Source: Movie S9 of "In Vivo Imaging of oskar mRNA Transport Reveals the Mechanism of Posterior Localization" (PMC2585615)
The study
The authors film fluorescently labelled osk mRNA particles in living Drosophila oocytes at high frame rate, track them by hand, and compare wild type with mutants known to disrupt osk mRNA localization, to test competing models of how the mRNA is localized.

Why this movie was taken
It compares a wild-type oocyte (left, "wt (GFP-Stau)") with a btz2 germline clone (right); Barentsz (btz) is an exon junction complex component. Both express GFP-Stau, an RNA-binding protein used as the marker for osk mRNA particles. Small bright dots are GFP-Stau; large grey round structures are yolk vesicles. Posterior is to the right. Wide-field deconvolution imaging, single focal plane, 0.478 s per frame. The opening views differ in scale (bars: left 10 µm, right 20 µm). The end shows magnified views (5 µm bar on left) with coloured lines, apparently added tracks of selected particles. How the file is divided into segments or repeats is not stated, so file length may not equal real time.

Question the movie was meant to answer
How are GFP-Stau particles distributed and how do they move in a btz2 oocyte compared with wild type?

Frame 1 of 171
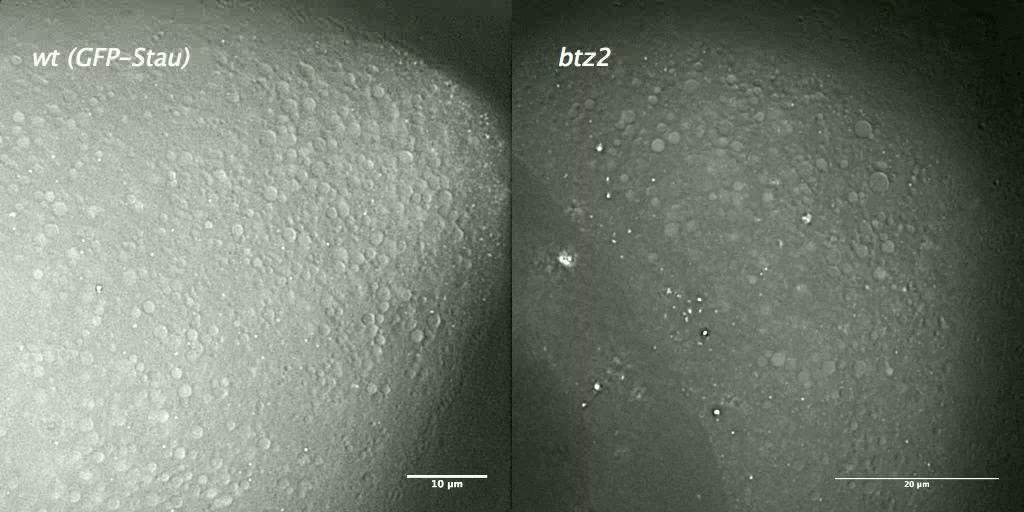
The stage 9-10 oocyte (stage inferred from the abundant yolk) is a single large cell that must put osk mRNA at its posterior pole, where Oskar protein specifies the germ cells and abdomen. Nurse cells make osk and pass it into the oocyte. There it travels in particles with Staufen, so GFP-Stau reports where the RNA is. Other work shows that kinesin-1 carries these particles along microtubules that are only weakly biased toward the posterior, and that the exon junction complex, which includes Barentsz, is needed for efficient kinesin-dependent transport (PMC5286366). The comparison asks whether losing Barentsz stops particles from moving, or changes how often, how fast or in which direction they move.

In wild type, small GFP-Stau particles are dispersed among the yolk vesicles and concentrated along the posterior cortex, so delivery is already under way. In the btz2 oocyte that posterior accumulation is missing. The brightest Staufen signal instead sits in clumps toward the anterior, near a smooth, yolk-free region that is probably nurse cell cytoplasm, while many dimmer dots lie scattered among the yolk vesicles. The mutant's RNA is therefore enriched anteriorly rather than confined there. The yolk-filled cytoplasm looks broadly similar, which argues against gross disruption of the oocyte. Some large clumps may be aggregates or autofluorescent debris rather than transport particles. One frame shows distribution only; whether mutant particles move is still open.

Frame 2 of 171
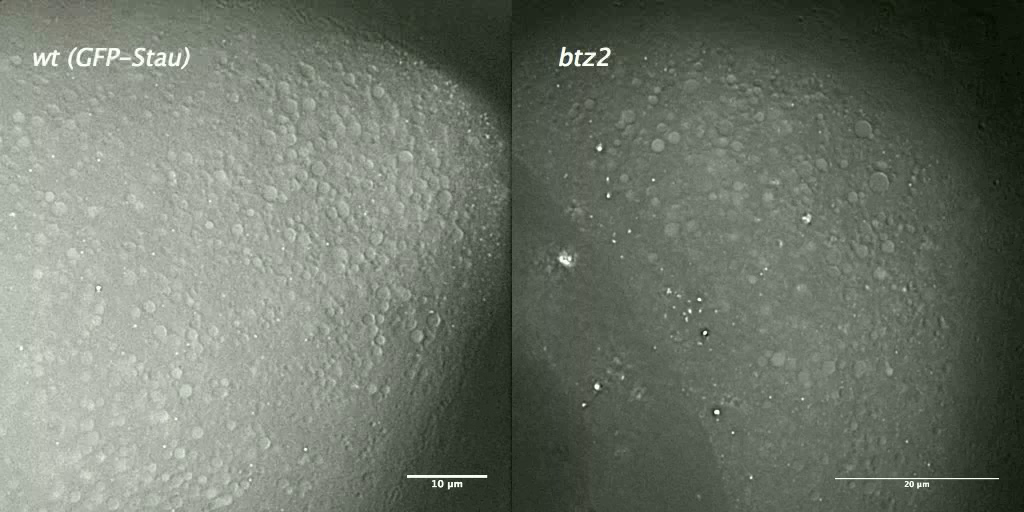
Over this single step, nominally about half a second, most wild-type GFP-Stau particles away from the pole stay put. Dots among the yolk vesicles keep their positions to within about 0.2 µm, and the posterior cortical accumulation is unchanged. Other work shows that at any moment most osk particles are stationary (PMC5286366). A mostly still population therefore fits intermittent transport rather than a steady stream toward the pole. A few faint dots are visible in only one of the two frames. They may have left or entered the thin focal plane, and none shows a clear directed run.

The btz2 oocyte cannot be judged over this step, because its image has not been refreshed: the same picture is simply shown again. Its anterior clumps and scattered dots staying in place is therefore not evidence that particles are paused without Barentsz; longer tracks are needed. The wild-type oocyte dims overall, probably from illumination or bleaching rather than loss of Staufen.

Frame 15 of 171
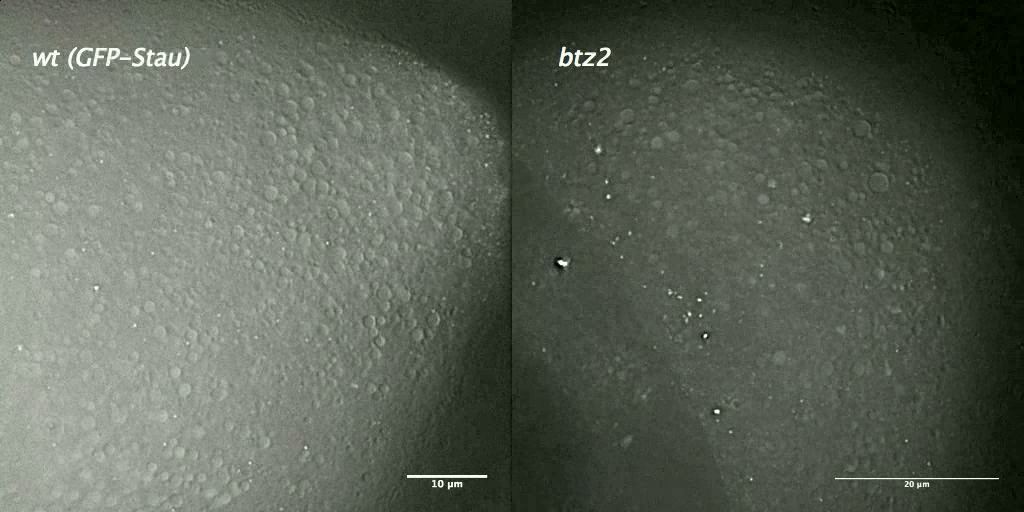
Over a nominal six seconds, the wild-type oocyte keeps its brighter GFP-Stau particles almost parked. Individual dots among the yolk vesicles end within a few tenths of a micrometre of where they started, and the posterior cortical enrichment persists. In other work, osk particles run at a few tenths of a micrometre per second or faster, so an uninterrupted run would carry a particle micrometres in this time. These particles are therefore paused, probably tethered or confined by crowded cytoplasm. The yolk vesicles also keep their arrangement, which argues against fast streaming sweeping RNA along.

In the btz2 oocyte, the cluster at the anterior edge of the yolk remains, with small rearrangements but no visible exodus toward the posterior, which stays without enrichment. In the presumed nurse cell cytoplasm, the largest clump becomes more compact and a smaller one vanishes within about a second. Both probably turned or left the thin focal plane, so neither demonstrates directed transport. Fainter particles, which could still be moving, cannot be followed reliably here.

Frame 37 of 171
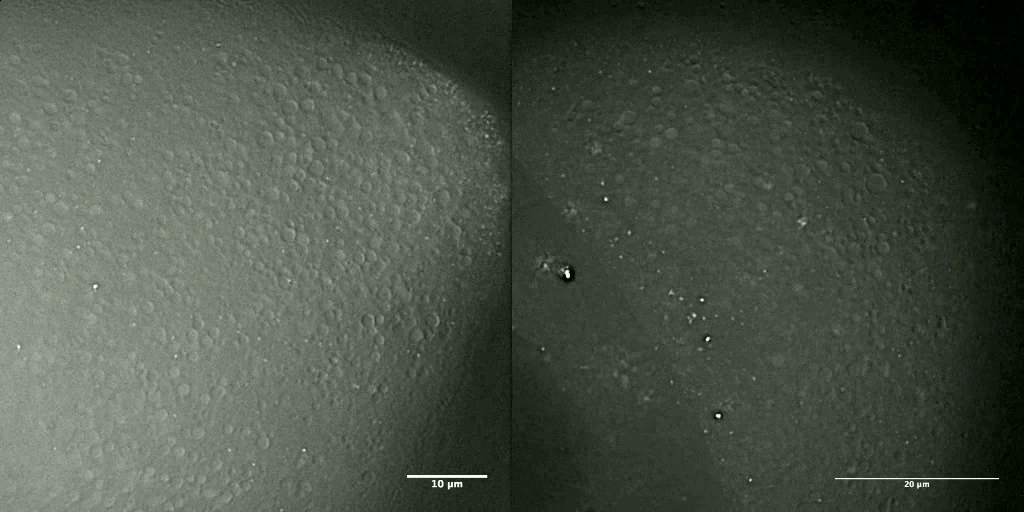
The btz2 oocyte shows a directed osk particle run, so losing Barentsz does not abolish movement. Just posterior to the anterior cluster, one Staufen particle becomes a sharp dot, streaks anteriorly over about 2.6 µm in a nominal 3 s, then blurs out. Its signal smears along its path, while two bright dots less than 2 µm from its starting point hardly move. This rules out bulk flow and fits a motor pulling the particle along a microtubule. One run says nothing about frequency or bias. The anterior cluster otherwise holds its pattern and no posterior cap forms. The largest clump, in the presumed nurse cell cytoplasm, drifts about 1.6 µm along the oocyte's anterior margin rather than into the oocyte, and diffuse material appears beside it; bulk movement or focus change is the likely cause. Two bright clumps within the oocyte fade almost in place, as if leaving the focal plane.

Wild-type osk particles mostly stay confined over the same nominal 10 s. The brightest GFP-Stau dot stays within about 0.3 µm, while a nearby fainter one creeps about 0.7 µm anteriorly. At under 0.1 µm/s, that is slower than motor runs reported elsewhere, so local cytoplasmic movement or constrained diffusion is more likely. The posterior cortex keeps its dense particles, consistent with anchoring.

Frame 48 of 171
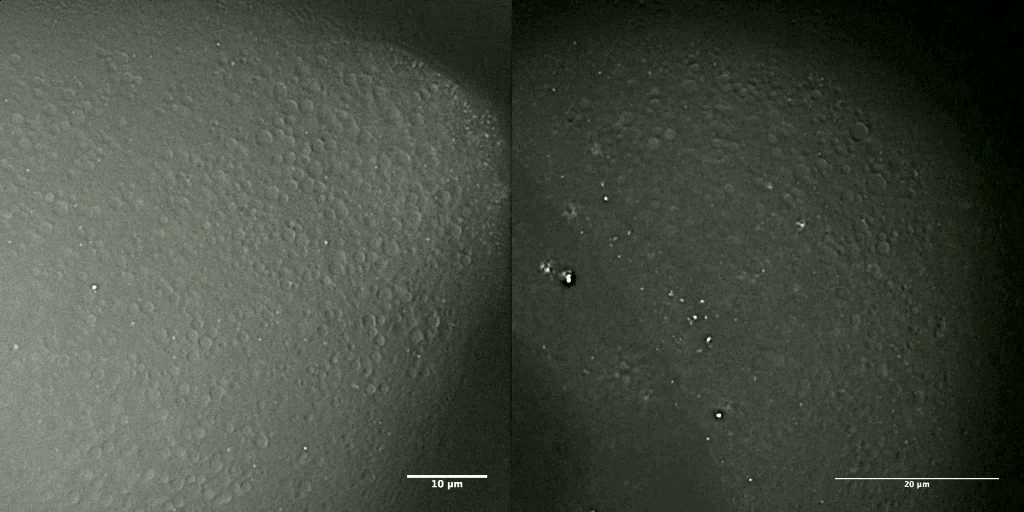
Wild-type osk particles remain mostly confined over a further nominal 5 s, still with no clear long run toward the pole. The brightest GFP-Stau dot and several fainter ones among the yolk vesicles shift by no more than about 0.2 µm. A dot farther anterior holds its place at first, then moves about 0.4 µm anteriorly and dims. Because neighbouring particles do not share this shift, it probably reflects local cytoplasmic movement combined with leaving the focal plane, although a brief, weak motor pull cannot be excluded. The dense posterior cortical population persists, again consistent with anchoring.

In btz2, the anterior Staufen cluster also holds its arrangement, no further directed run stands out, and still no posterior cap forms. In the presumed nurse cell cytoplasm, the largest clump moves only about 0.6 µm, while the diffuse material beside it becomes brighter and more compact, more likely through coming into focus than through new assembly. Apart from the mutant's earlier run, the bright particles look similarly still in both genotypes; what separates them so far is where Staufen accumulates.

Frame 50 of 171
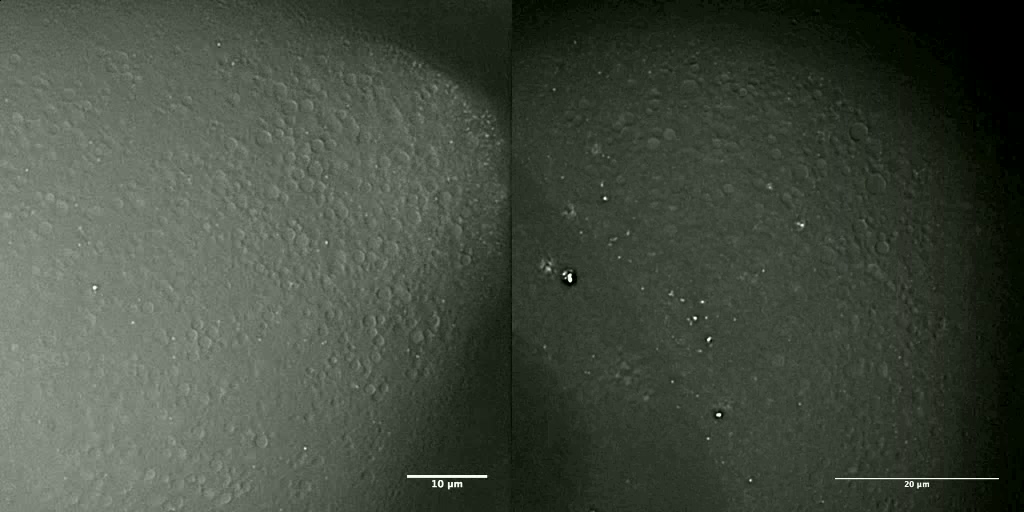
Most wild-type osk particles remain confined over this nominal second. The brightest GFP-Stau dot among the yolk vesicles and several of its neighbours shift by no more than about 0.2 µm, and the posterior cortical population persists. The dot at the anterior edge of the view, already dimming, fades to a smudge barely above background while edging about 0.3 µm farther anteriorly. Nearby dots stay bright, so general bleaching is unlikely; the particle is probably sinking out of the thin focal plane, and whether a motor or diffusion carries it cannot be told. The image also smooths at the end, so fainter dots that disappear are not evidence of movement.

In btz2, the anterior Staufen cluster holds its pattern and the posterior stays without a cap. The diffuse material beside the largest clump dims again, which supports the earlier reading that its brightening reflected focus rather than assembly.

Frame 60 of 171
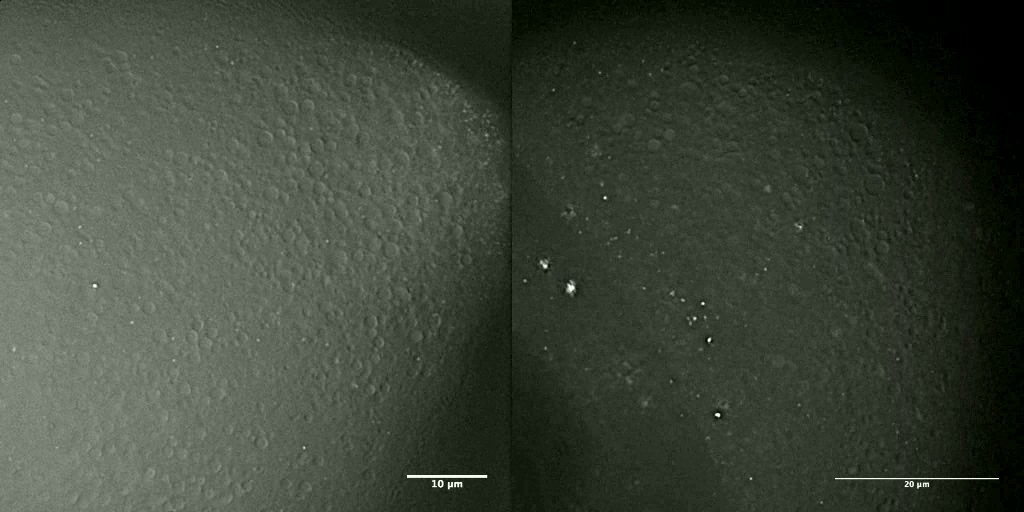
Most wild-type osk particles remain confined for another nominal 5 s. The brightest GFP-Stau dot among the yolk vesicles shifts by only about 0.2-0.3 µm, its fainter neighbours keep their spacing, and the posterior cortex stays occupied. The dot that had faded at the anterior edge of the view becomes distinct again at almost the same place, so it had slipped out of focus rather than been carried away. One dot nearer the posterior is lost with no visible run, so it probably left the focal plane too.

In btz2, the Staufen cluster at the anterior edge of the yolk still holds its pattern and no posterior cap appears. The largest clump, in the presumed nurse cell cytoplasm, drifts gradually by about 1.2 µm along the oocyte's anterior margin rather than toward the posterior, and changes shape. The material beside it barely shifts but becomes bright and compact again, its repeated fading and return supporting a focus effect. Because these neighbours do not move together, uniform bulk flow, suggested earlier, fits less well; local flow or rotation is more likely, though motor pulling cannot be excluded. Neither clump's behaviour reveals how Barentsz loss affects transport inside the oocyte.

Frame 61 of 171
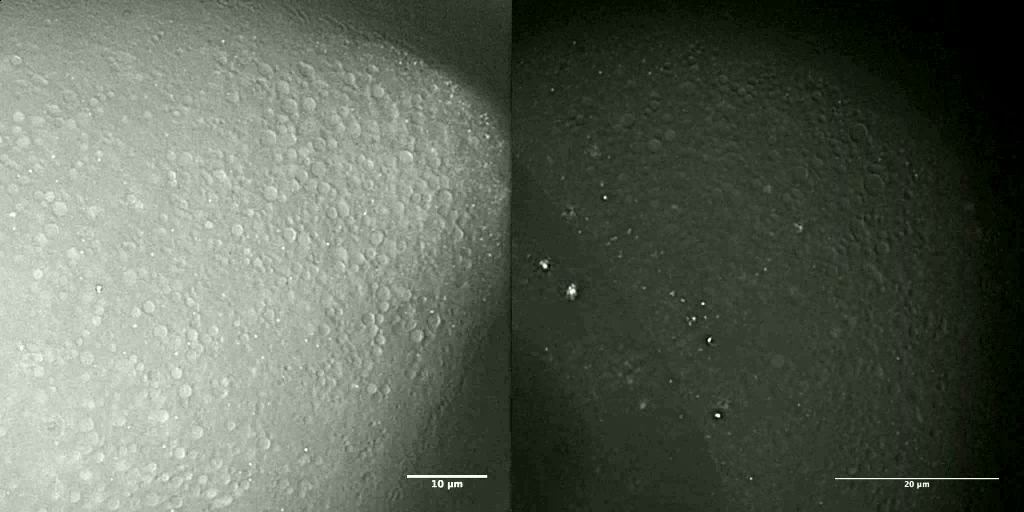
The wild-type oocyte probably has not changed this abruptly; its sequence appears to have jumped, most likely restarting. Its cytoplasm brightens in one step, and yolk vesicles turn from faint outlines into bright discs with many more Staufen dots among them. An oocyte could not make that much yolk or GFP-Stau in half a second. The opening images showed the reverse change, so yolk autofluorescence and background that had probably bleached seem to be restored. The brightest GFP-Stau dot is displaced about 0.6 µm, and other dots are rearranged, so these jumps should not be read as kinesin runs. The posterior cortex remains enriched in Staufen, and many yolk vesicles sit close to their former positions.

In btz2, by contrast, recording seems continuous: the anterior cluster keeps its pattern, the largest clump shifts only slightly, and no posterior cap appears. The comparison still separates the genotypes by Staufen distribution, not yet by particle motility.

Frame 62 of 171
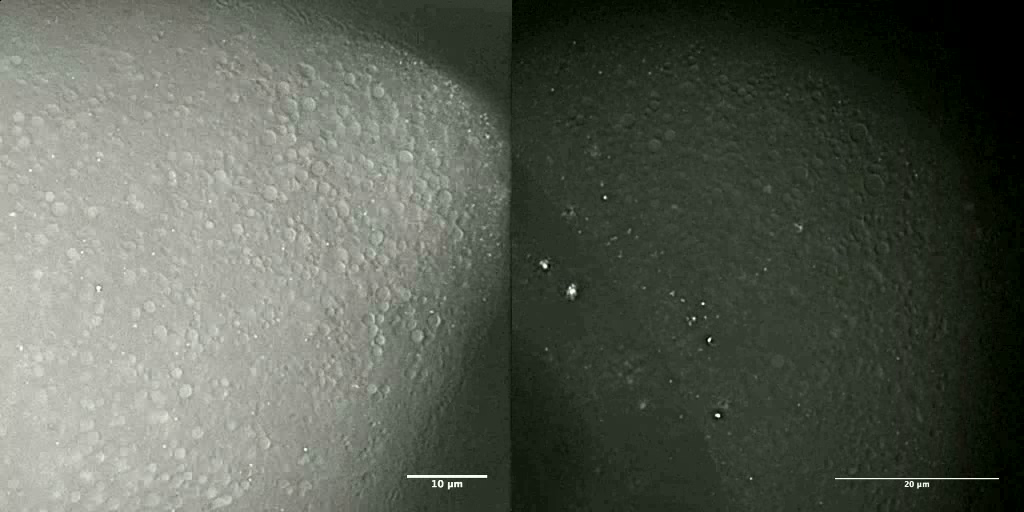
Wild-type osk particles stay essentially parked over this nominal half second. The brightest GFP-Stau dot and many neighbours among the yolk vesicles hold position to within about 0.2 µm, while the posterior cortex stays occupied. This supports the earlier reading that the displaced dots in the previous step reflected a jump in the sequence, not sudden motor runs. The oocyte also dims in a single step, with its yolk vesicles losing contrast, exactly as it did at the opening: these two frames repeat the first two. The step is therefore not a second measurement of particle behaviour, and the dimming again fits rapid bleaching or an illumination change rather than consumption of yolk or loss of Staufen. A few faint dots disappear as the image smooths, so their loss is not evidence of movement.

The btz2 oocyte cannot be judged here, because its image is simply held over this step. Half a second is in any case too short to compare motility between the genotypes.

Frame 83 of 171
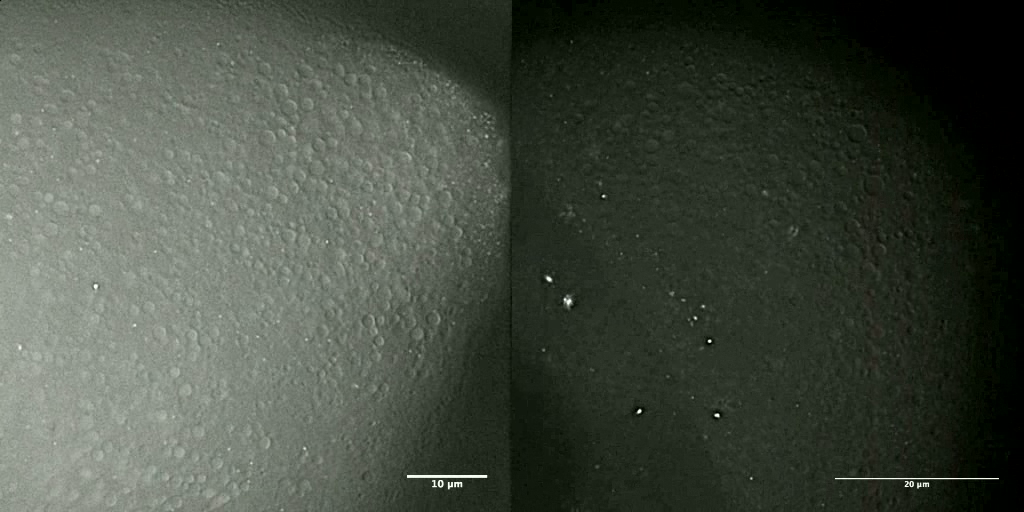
The wild-type oocyte adds nothing new in this interval: its sequence replays the opening ten seconds or so, and the same osk particles hold the same places with the same slow fading of background and yolk. The brightest GFP-Stau dot makes its earlier creep of about 0.4 µm, and the posterior cortex stays occupied. Seeing the particles parked twice should not be counted as twice the evidence.

The btz2 oocyte does move on. Its anterior cluster keeps its pattern and no posterior cap forms. A diffuse patch near the anterior margin sharpens into a compact dot within about 1.5 s and then barely moves, so it probably came into focus rather than assembled or arrived by transport. The two clumps in presumed nurse cell cytoplasm linger, then in the last few seconds both shift about 1 µm roughly the same way, along the oocyte's anterior margin rather than posteriorly. This shared movement strengthens the case for local flow, against the earlier mismatch between them.

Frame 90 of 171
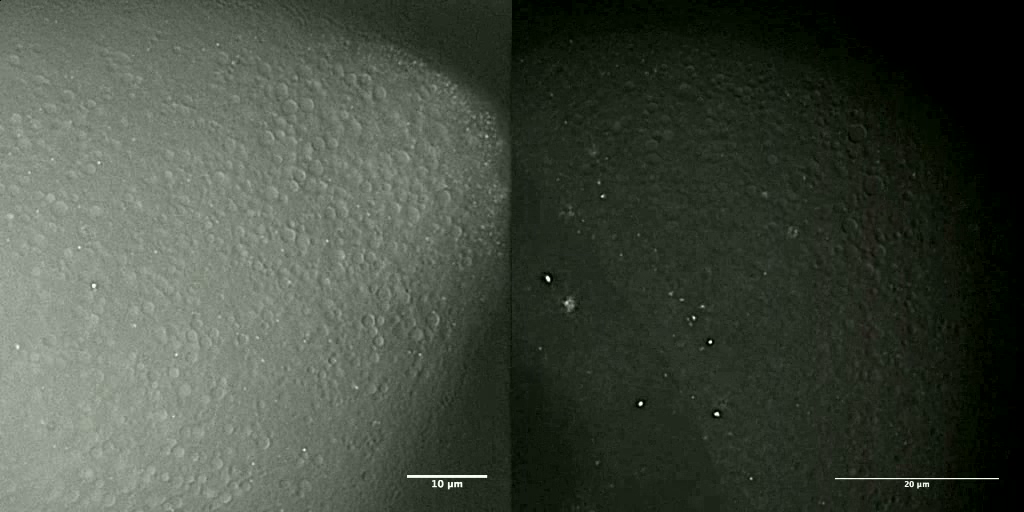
The btz2 oocyte keeps its anterior cluster and forms no posterior cap, but one bright clump on the apparent nurse cell side of the yolk edge moves steadily sideways by about 0.9 µm while its neighbours across that edge barely shift. At roughly 0.3 µm/s, this could be motor-driven or local flow; even a motor run outside the oocyte would not show that osk transport within it works. The paired clumps nearby do not continue their shared drift: one brightens with little net displacement while the larger becomes diffuse. This fits separate movements in depth and weakens the earlier case for a common flow.

The wild-type oocyte is still replaying its earlier sequence over this nominal 3.3 s, so its parked osk particles are not fresh evidence. The brightest GFP-Stau dot creeps about 0.25 µm anteriorly and the posterior cortex stays occupied, as before. One dot among the yolk vesicles appears midway and then stays put, so it probably entered the focal plane from above or below.

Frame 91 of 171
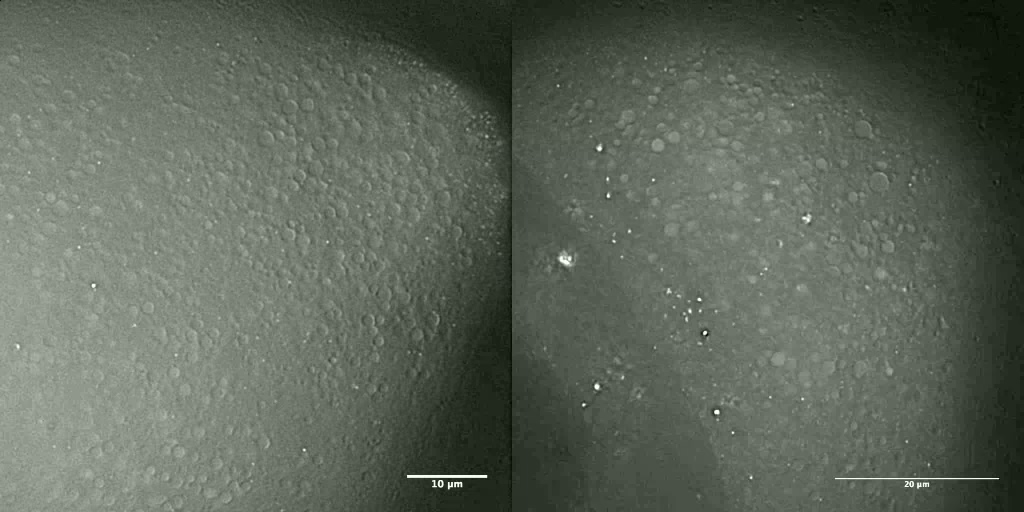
The btz2 oocyte has not changed this abruptly; its sequence has restarted, as the wild-type one did earlier, and this image is the opening one again. In one step its cytoplasm brightens, the yolk vesicles become filled discs and many dim GFP-Stau dots reappear among them, far faster than an oocyte could make yolk or Staufen. Jumps of the clumps at this moment are therefore not transport.

The restart allows a comparison across the whole mutant recording, nominally 43 s, although its image refreshes only about every second frame, so the real duration is uncertain. The anterior cluster is recognisable at both ends, its brightest dot differing by only about 1.3 µm and large yolk vesicles by about 0.9 µm, and neither end has a posterior cap. The largest clump in presumed nurse cell cytoplasm, by contrast, has drifted about 5.5 µm along the oocyte's anterior margin, so that cytoplasm moves more than the oocyte's. The restored signal again shows Staufen particles dispersed through the mutant's yolk; their later sparseness was partly bleaching or contrast. Losing Barentsz thus does not keep every particle at the anterior.

In wild type, still replaying earlier images, the brightest dot and posterior population stay in place.

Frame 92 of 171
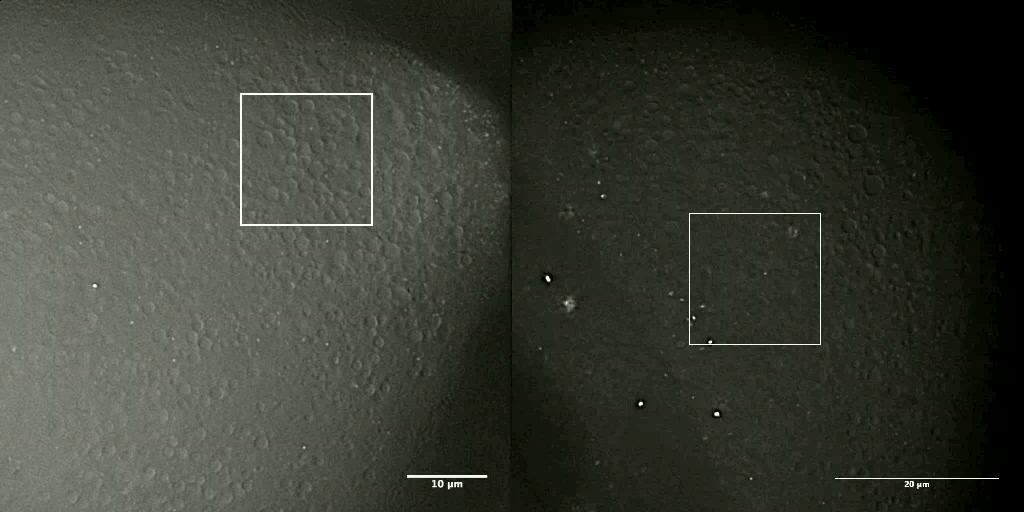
Neither oocyte shows a believable biological change here, because both sequences jump. The btz2 cytoplasm darkens and its yolk vesicles lose their fill in one step. The brightest dot of the anterior cluster shifts about 1.2 µm and large yolk vesicles about 0.8 µm, roughly the offsets noted at the previous jump. The mutant sequence has therefore returned to its late, bleached state, so the displaced or missing Staufen dots and clumps are not motor runs. The wild-type oocyte also darkens in one step and now matches the end of its own sequence, so dots that vanish there are not transport either. Its brightest dot lies within about 0.2 µm of its previous place only because that particle is parked throughout, and the posterior cortex remains enriched.

Boxes of similar real size, about 16 µm across, now mark yolk-rich cytoplasm, probably for the magnified views. The wild-type box lies short of the posterior cap; the btz2 box includes part of the anterior cluster and the cytoplasm posterior to it, where a mutant particle ran earlier. This choice should help show how unanchored particles move without Barentsz.

